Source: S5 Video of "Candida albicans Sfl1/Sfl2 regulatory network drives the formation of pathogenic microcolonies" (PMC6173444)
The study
The authors grow the fungal pathogen Candida albicans on a surface under continuous liquid flow, as a model of surfaces washed by saliva, and test which genes and transcriptional regulators affect how it grows there. They compare wild-type cells with deletion mutants.

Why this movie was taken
It is one of a set filming regulator mutants in the flow chamber. The cells are a homozygous deletion of SFL1, a transcriptional regulator of cell shape. They are in YPD medium at 37°C on a plastic slide, at a shear force of 0.8 dynes/cm2. Single panel, transmitted-light darkfield microscopy with no fluorescent marker: cells scatter light and look bright on a dark background. Flow runs from right to left. For the first 2 h (attachment phase) the medium carries 1 × 10^6 cells/ml and images are 2 min apart; afterwards (growth phase) the medium is cell-free and images are 15 min apart. The red clock at upper left gives hours, from 0.33 h to 23.00 h in the usable frames. Red scale bar 100 µm.

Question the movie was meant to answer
How do cells lacking SFL1 attach to the surface under flow, and what do they do there over the following hours?

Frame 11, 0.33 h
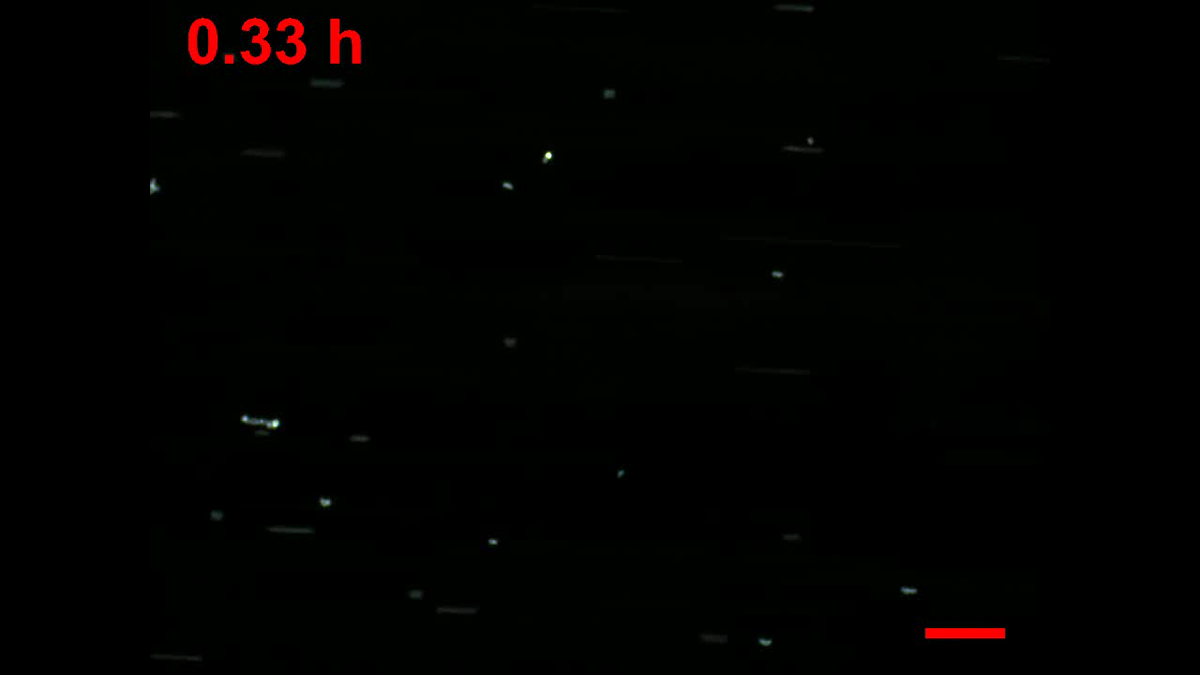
Candida albicans is beginning to colonise bare plastic, with the medium delivering cells that must stick before shear carries them away. The yeast holds on through cell-wall adhesins such as the Als proteins. In other work, warm, rich medium like this 37°C YPD promotes a switch from budding yeast to elongating hyphae, which carry further adhesins such as Hwp1 and Als3. Sfl1 normally represses much of this filamentation and adhesion programme, and mutants lacking it are reported to filament and clump more readily. The experiment therefore asks whether loss of this brake changes how cells attach, stay yeast or filament, detach and build biomass under flow.

At 20 min, colonisation is sparse. About a dozen compact, scattered points are probably single or budding yeasts that were stationary during the exposure, though one frame cannot show that they are firmly bound. Streaks along the flow axis are cells in motion: the long, faint ones are probably carried in faster fluid, and the short, bright ones probably drift or roll slowly near the wall. One elongated group, about 45 µm long, may be a small clump, either delivered intact or assembled by cell-cell adhesion. No hypha can be identified yet, and most of the surface is unoccupied.

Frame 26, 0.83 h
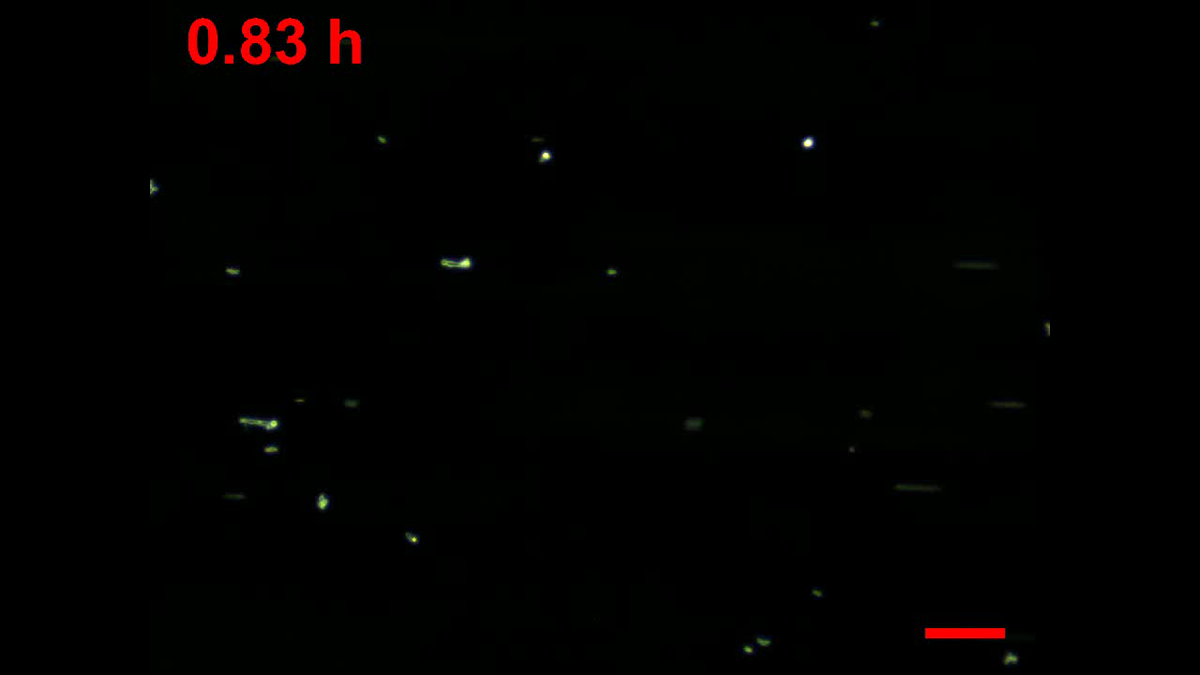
Colonisation of the plastic is a balance of capture and loss: the mutant gains firmly held cells, but many contacts fail. Only about six of the objects present at 20 min, including the elongated group, hold their positions to 50 min, so that group is firmly bound. Several others sit still for minutes and then vanish, as expected if the first few adhesin bonds are weak and only some contacts mature. New arrivals offset the losses, leaving roughly fifteen cells or groups that keep their places across successive images.

A second elongated group, about 35 µm long, appears whole between 0.50 and 0.53 h and stays. Growth could not build it in two minutes, so the flow delivered it. Its smooth, parallel-edged body suggests a cell that had already elongated into a short filament before it landed, rather than a heap of yeasts. By 0.83 h its upstream end has thickened, perhaps by catching a cell. One compact resident enlarges by more than half between 0.53 and 0.63 h, too fast for budding, so it probably captured a neighbour. Other cells settle beside residents, though chance could explain this. No germ tube is seen growing, and proliferation contributes little so far.

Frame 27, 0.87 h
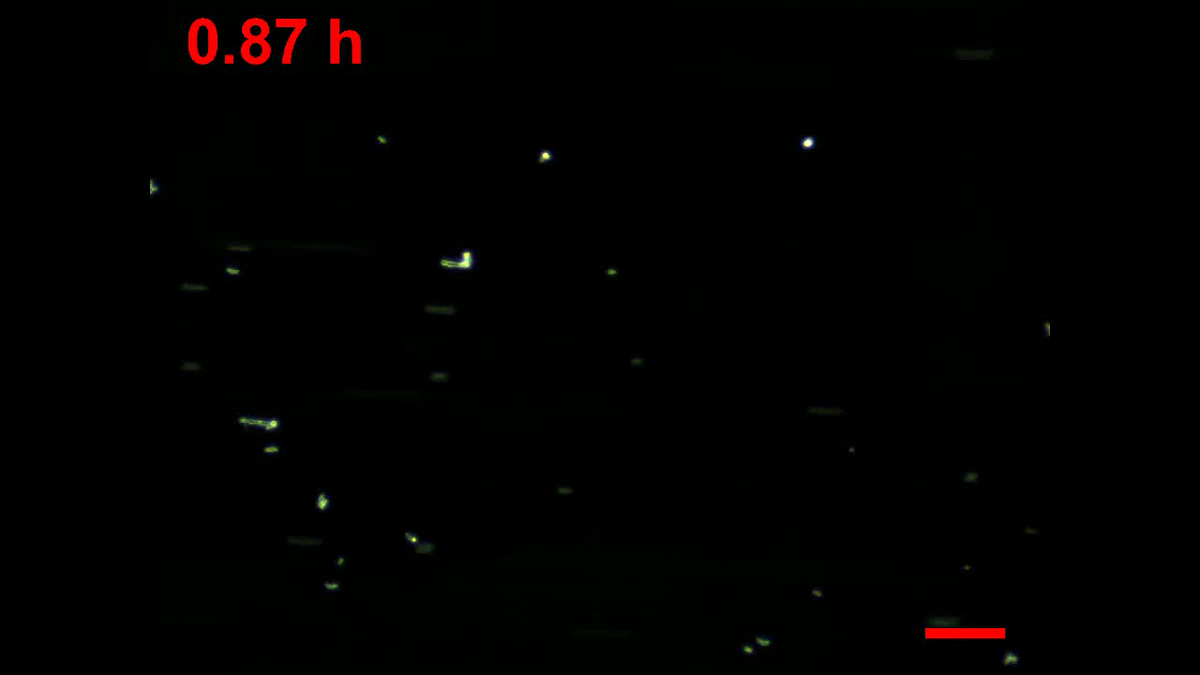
The mutant is still gaining biomass by capture, and one of the two elongated groups has probably gained a passenger. Its upstream end was already thickened at 0.83 h, and within two minutes a side lobe roughly 10 µm long stands out from it while the rest keeps its length. Hyphae extend far too slowly for that, so an incoming cell most likely hit the upstream face and stuck, perhaps through cell-cell adhesins. A loose part of the group swinging outward is less likely but possible.

Two more cells now sit on previously empty plastic; whether they are bound is not yet clear. Several faint, weakly held or drifting cells have gone, while the established residents keep their places.

The other elongated group also shows a straight, parallel-edged body, with a round cell at its upstream end, so both could be already elongated cells or short filaments trailing downstream. No growth in place is evident.

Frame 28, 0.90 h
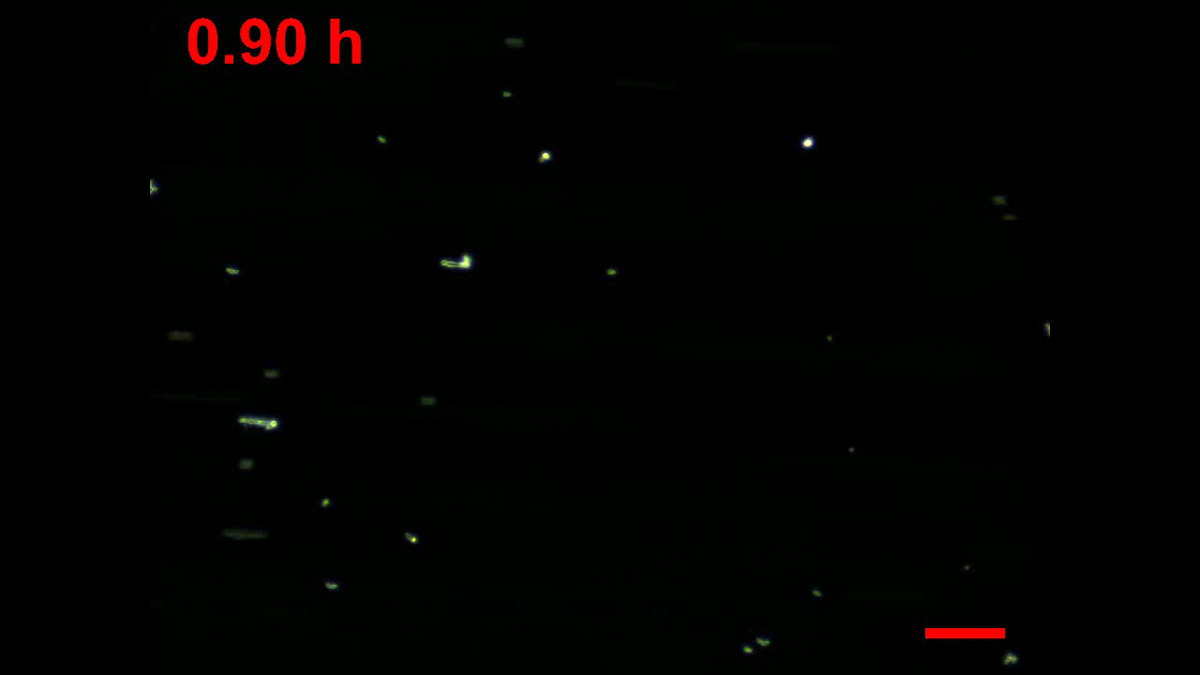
Attachment is turning over, and cells are being lost from a cluster as well as from bare plastic. One compact cluster, downstream of the middle of the field, shrinks to roughly half its size within two minutes while a remnant stays put. One or more cells probably peeled away because their bonds to the cluster or plastic gave way under shear. If this is the resident I called enlarged earlier, its extra mass was more likely a captured cell than firmly attached new growth.

The upstream lobe on the other group persists, slightly more compact, which supports capture followed by a small settling or reorientation under flow. Both elongated groups hold position without measurable lengthening.

Elsewhere, the small cell beside the straight-bodied group has gone, as has another farther downstream, while a couple of new cells appear on open plastic. Most established residents remain, so the mature contacts withstand this shear.

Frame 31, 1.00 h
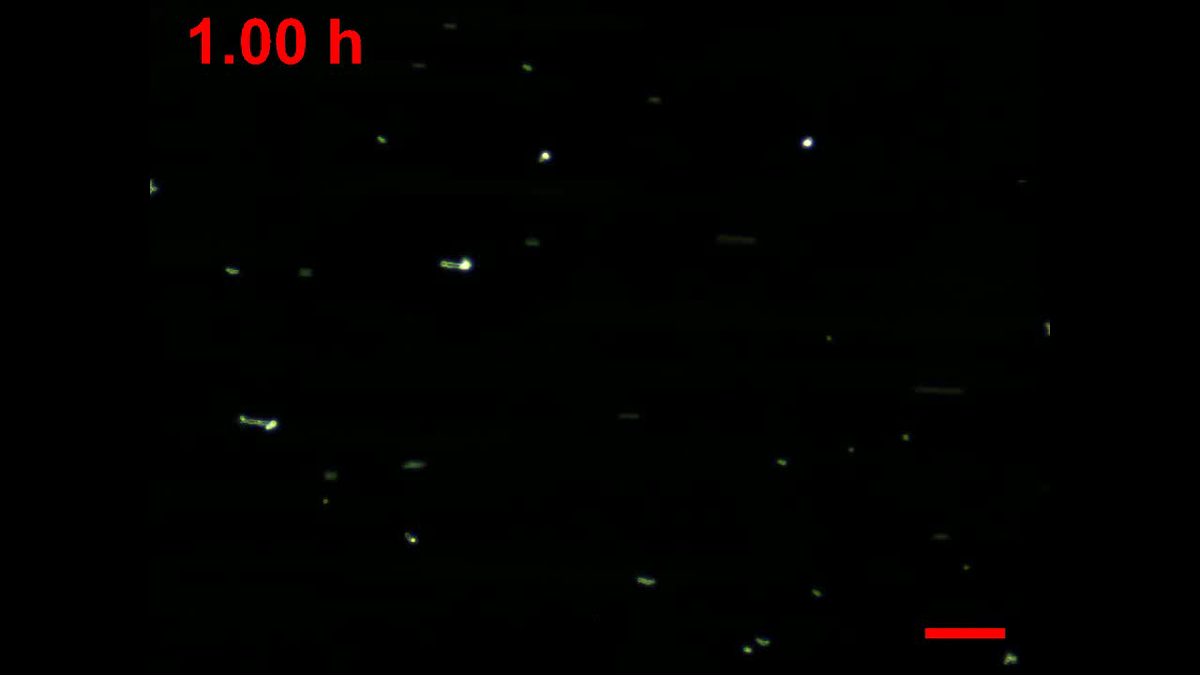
The mutant keeps trading cells with the flow, and net gain over these six minutes is small. Three new cells hold fixed spots on open plastic for at least two successive images, so they have passed the first test of attachment. Against that, a cell in the downstream lower part of the field, which landed at 0.87 h, sits firm for minutes and then goes. The remnant of the cluster that lost cells at 0.90 h holds until 0.97 h and now dwindles to a faint point. It probably lost another partner cell or bud, so this group is coming apart piece by piece. Several short streaks are cells drifting near the wall, so supply is not limiting; forming lasting bonds probably is.

The captured lobe on the upstream end of one elongated group survives and now lies nearly in line with the body, as if shear swung it around before its contacts tightened. Neither elongated group measurably lengthens. This does not rule out hyphal growth: a tip typically adds only a few micrometres in this time, barely resolvable here.

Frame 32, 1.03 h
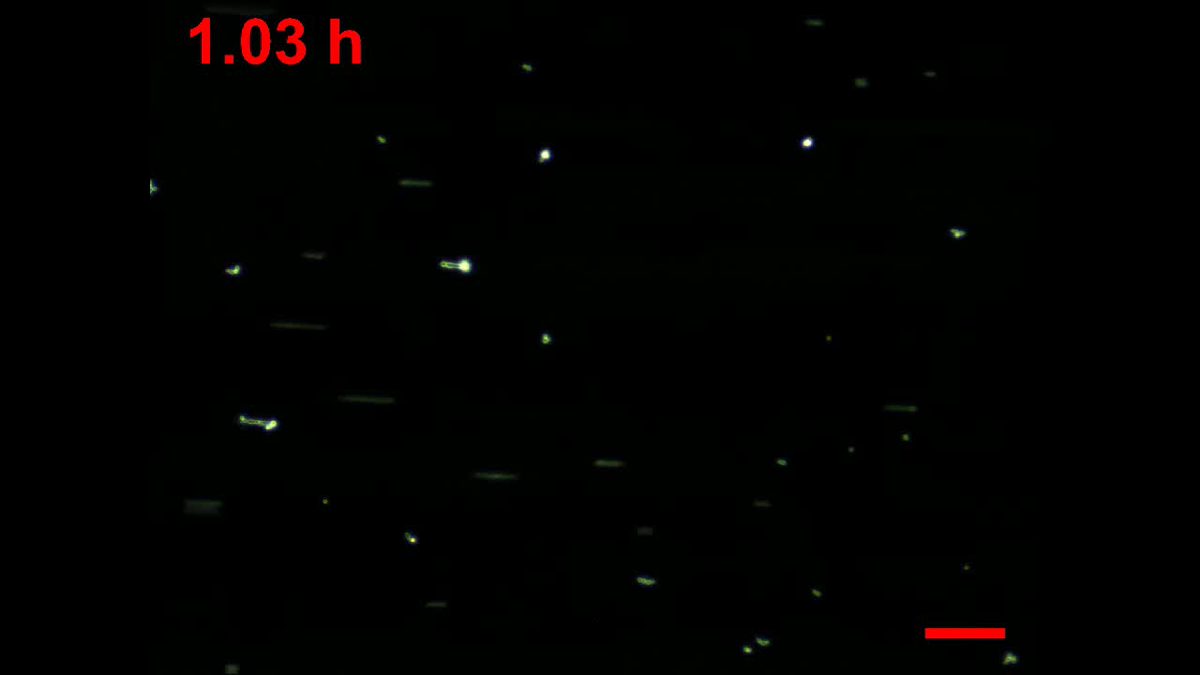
The mutant comes out slightly ahead over these two minutes. Two compact, sharply outlined cells or small groups now sit on formerly bare plastic, one just upstream of and below the lobed elongated group and a two-lobed one in the upstream half of the field. Neither can have grown there this quickly, so the flow delivered them. The two-lobed one is probably a mother with its bud or a pair of cohering cells, and whether either adheres lastingly is unknown.

Nearly every sharply outlined resident holds its place, including the recent small arrivals; the one clear absence is an object at the upstream edge. This fits contacts strengthening with time, probably as more adhesins engage. The blurred objects have all changed places, so they are passing cells. Their differing streak lengths suggest they travel at different heights, and therefore speeds, above the wall.

The straight-bodied group keeps its length and upstream round cell, and the lobed group is also unchanged, so no hyphal extension is resolvable.

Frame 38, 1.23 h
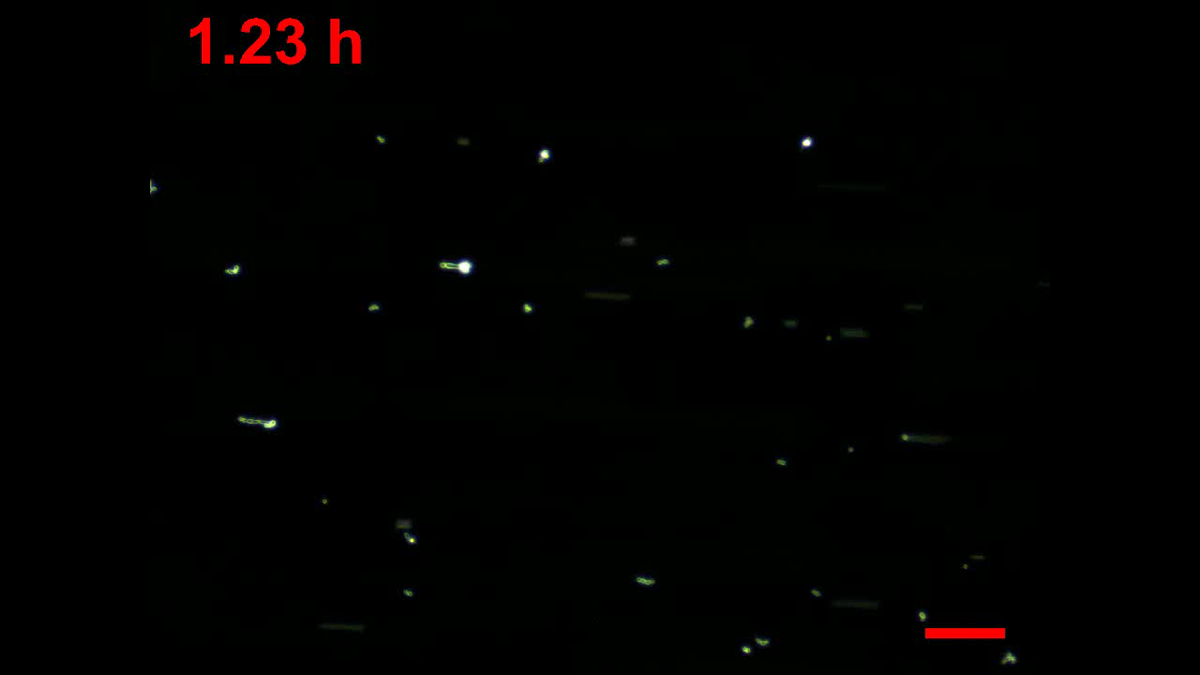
Cell-cell capture by the mutant proves reversible. The straight-bodied group gains a bright, compact cell at its downstream end by 1.13 h and holds it for minutes. A large clump, about 30 µm across, then rests there at 1.20 h. By 1.23 h the clump and the added cell are gone, leaving a slimmer downstream end, while the anchored body and its upstream round cell hold. A bulky clump probably catches enough drag to break its few fresh bonds and strip its neighbours. The other elongated group keeps its captured upstream lobe and is untouched.

The two arrivals I flagged at 1.03 h also fail: the two-lobed one leaves by 1.10 h, and the other enlarges by about 1.13 h, probably by catching a cell, then vanishes after 1.20 h. A smaller cell now nearby may be a reattached fragment or a new arrival.

Attachment still gains slightly: four newcomers persist on open plastic, and older residents mostly stay. Neither elongated group lengthens measurably in 12 min, so any hyphal extension is at most a few micrometres.

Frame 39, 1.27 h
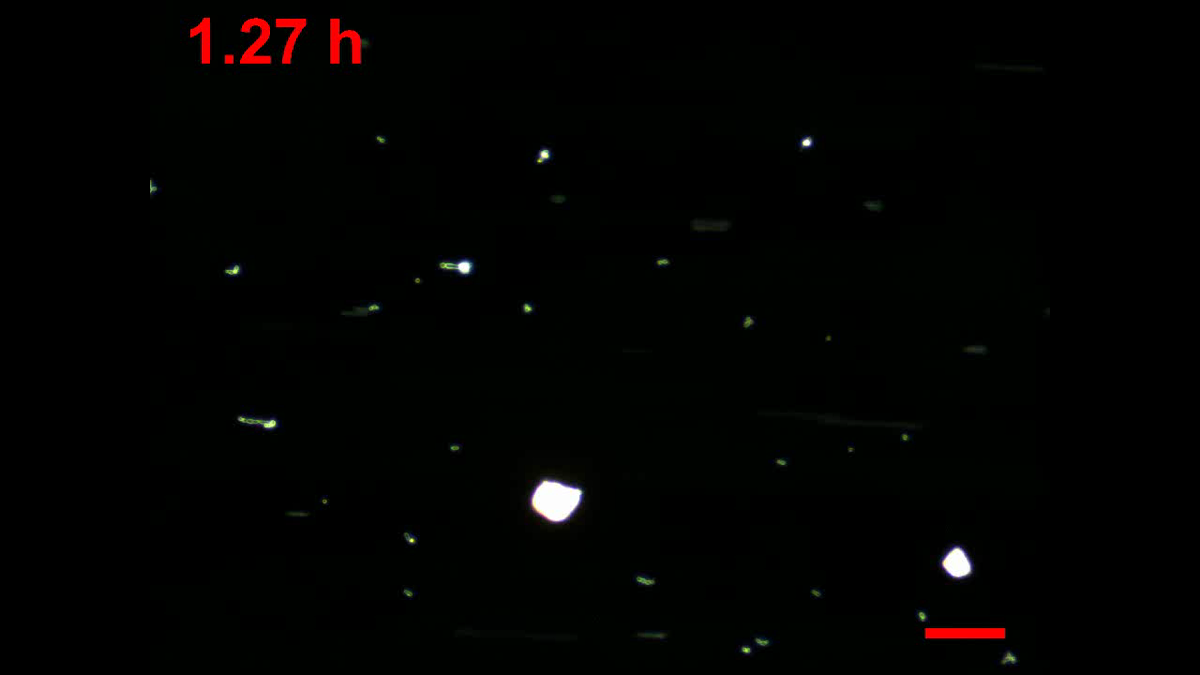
Large, dense aggregates now reach the surface. Two very bright bodies, roughly 60 and 35 µm across, occupy plastic that held at most one small cell two minutes ago. Growth cannot build them that fast, so the flow delivered them, probably as clumps of many cells held together by cell-cell adhesins. Sfl1 is reported to restrain flocculation (PMC3744398), but the wild-type movie of this set also shows bright compact bodies lodging in this phase, so clumping cannot be credited to the deletion. Saturated scattering also hides individual cells, and debris is possible. Their sharp edges mean they were nearly still during the exposure, not that they are anchored; as the earlier lost clump showed, a large body feels strong drag. The smaller one overlies a tiny resident's position, so that cell is either covered or swept off.

Single-cell capture continues, with two small arrivals on open plastic. A third cell, which had a streak leading into it from upstream at 1.23 h, remains and was probably caught as it arrested. Nearly all established residents hold, and neither elongated group lengthens.

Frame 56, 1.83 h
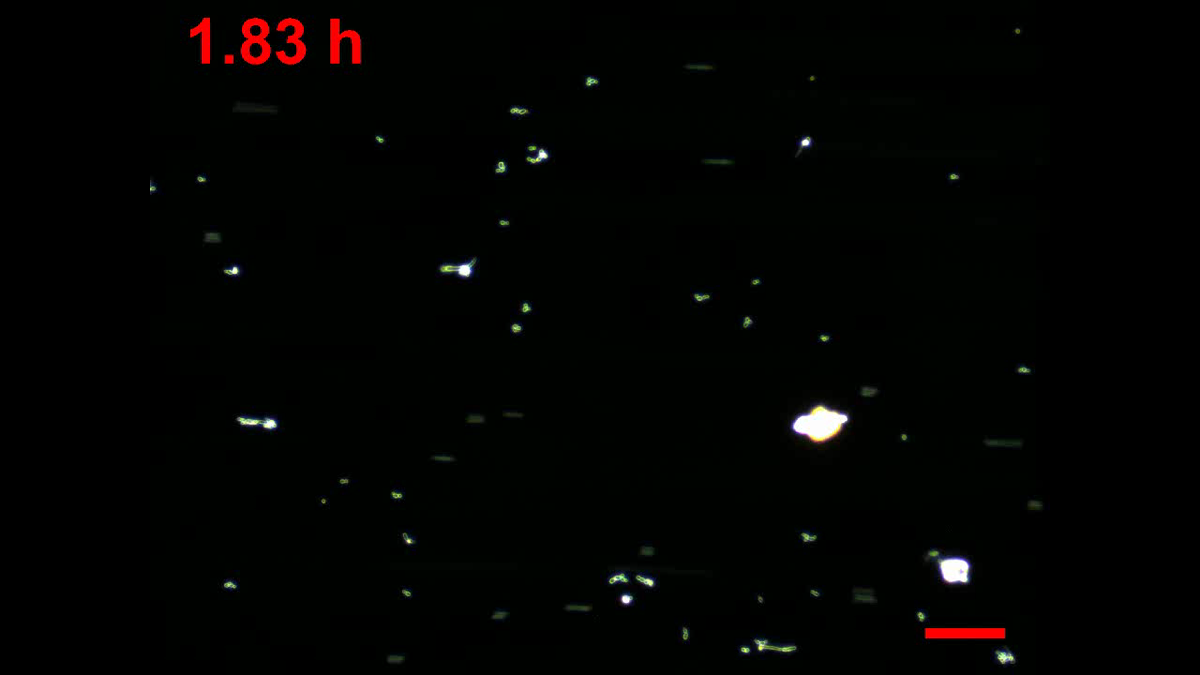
The mutant now shows its first convincing filamentous growth in place. A compact resident in the upstream upper part of the field puts out a thin process, faintly visible by about 1.35 h, clear by 1.47 h and roughly 15 µm long by 1.83 h. The elongated group with the captured upstream lobe bears a shorter one, from about 1.5 h, emerging at the lobe and pointing upstream. These gradual, narrow extensions from fixed cells are probably germ tubes, a rate plausible for hyphae at 37°C, although late-captured thin cells are not excluded. The straight-bodied group still does not lengthen.

Capture still adds most biomass. A body about 45 µm long joins a lower resident between 1.80 and 1.83 h, too fast for growth, and small groups form beside established cells.

The largest aggregate was truly held: it stays put until 1.80 h, more than half an hour, collecting cells and short filaments on its downstream side, where shear is probably weaker. Within two minutes it then vanishes with them, leaving bare plastic. Another large clump arrives upstream. The smaller aggregate reorients yet remains.

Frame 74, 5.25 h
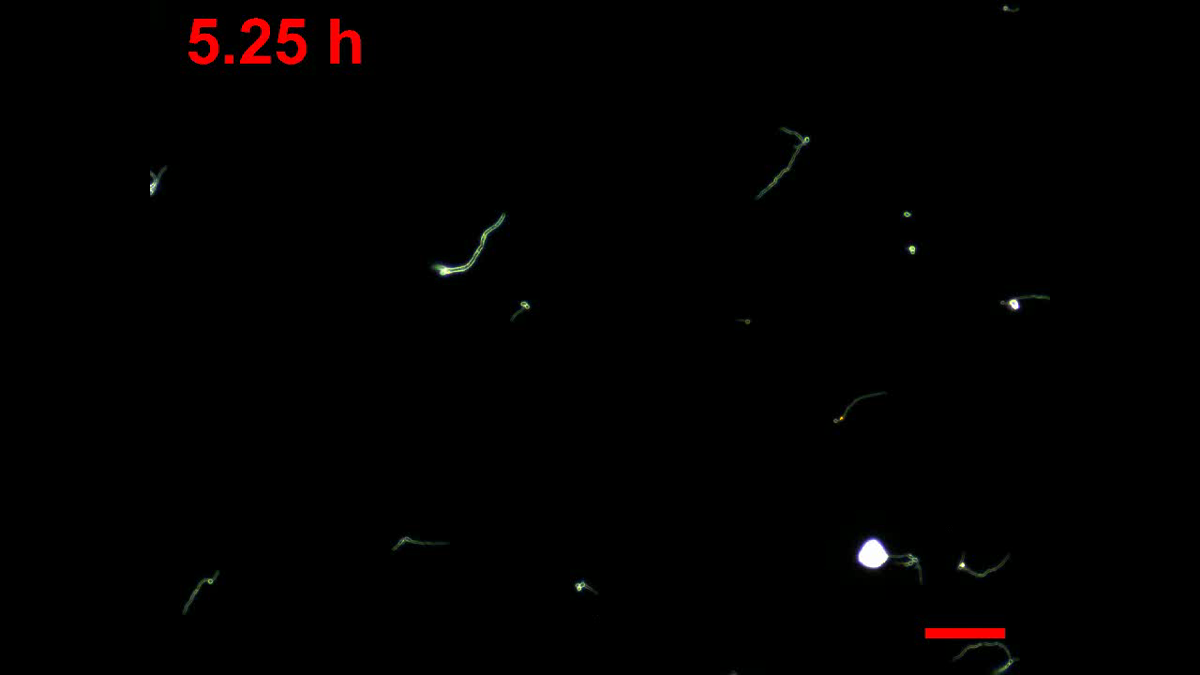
The mutant has switched from capture to growth in place, and anchored filaments now make up much of a much thinner population. Once the medium is cell-free, the passing streaks stop. Residents barely change from 2.25 to 2.75 h, then about 70% vanish in one 15-min step by 3.00 h, including two large aggregates and the straight-bodied elongated group. Nearly half of the remainder goes in a second step between 3.75 and 4.00 h. Such synchronous losses point to brief disturbances of the flow rather than steady failure of bonds; losses also come in bursts in the wild-type movie.

Survivors filament steadily. The two germ tubes flagged at 1.83 h are confirmed: one now reaches about 95-100 µm with a second process from its mother cell. The other group sheds its captured lobe by 3.00 h, revealing one filament running on from its elongated body, and totals about 110 µm. That is about 20-25 µm/h, plausible for hyphae, though septa and cell type are unresolved. Several filaments point against the flow, so shear does not simply dictate direction.

Compact bodies beside filaments shed while the filaments hold, even a germ tube at the edge of a lost aggregate. A new aggregate rests against a filamentous group that stood bare at 4.50 h, so filaments probably snag clumps shed upstream.

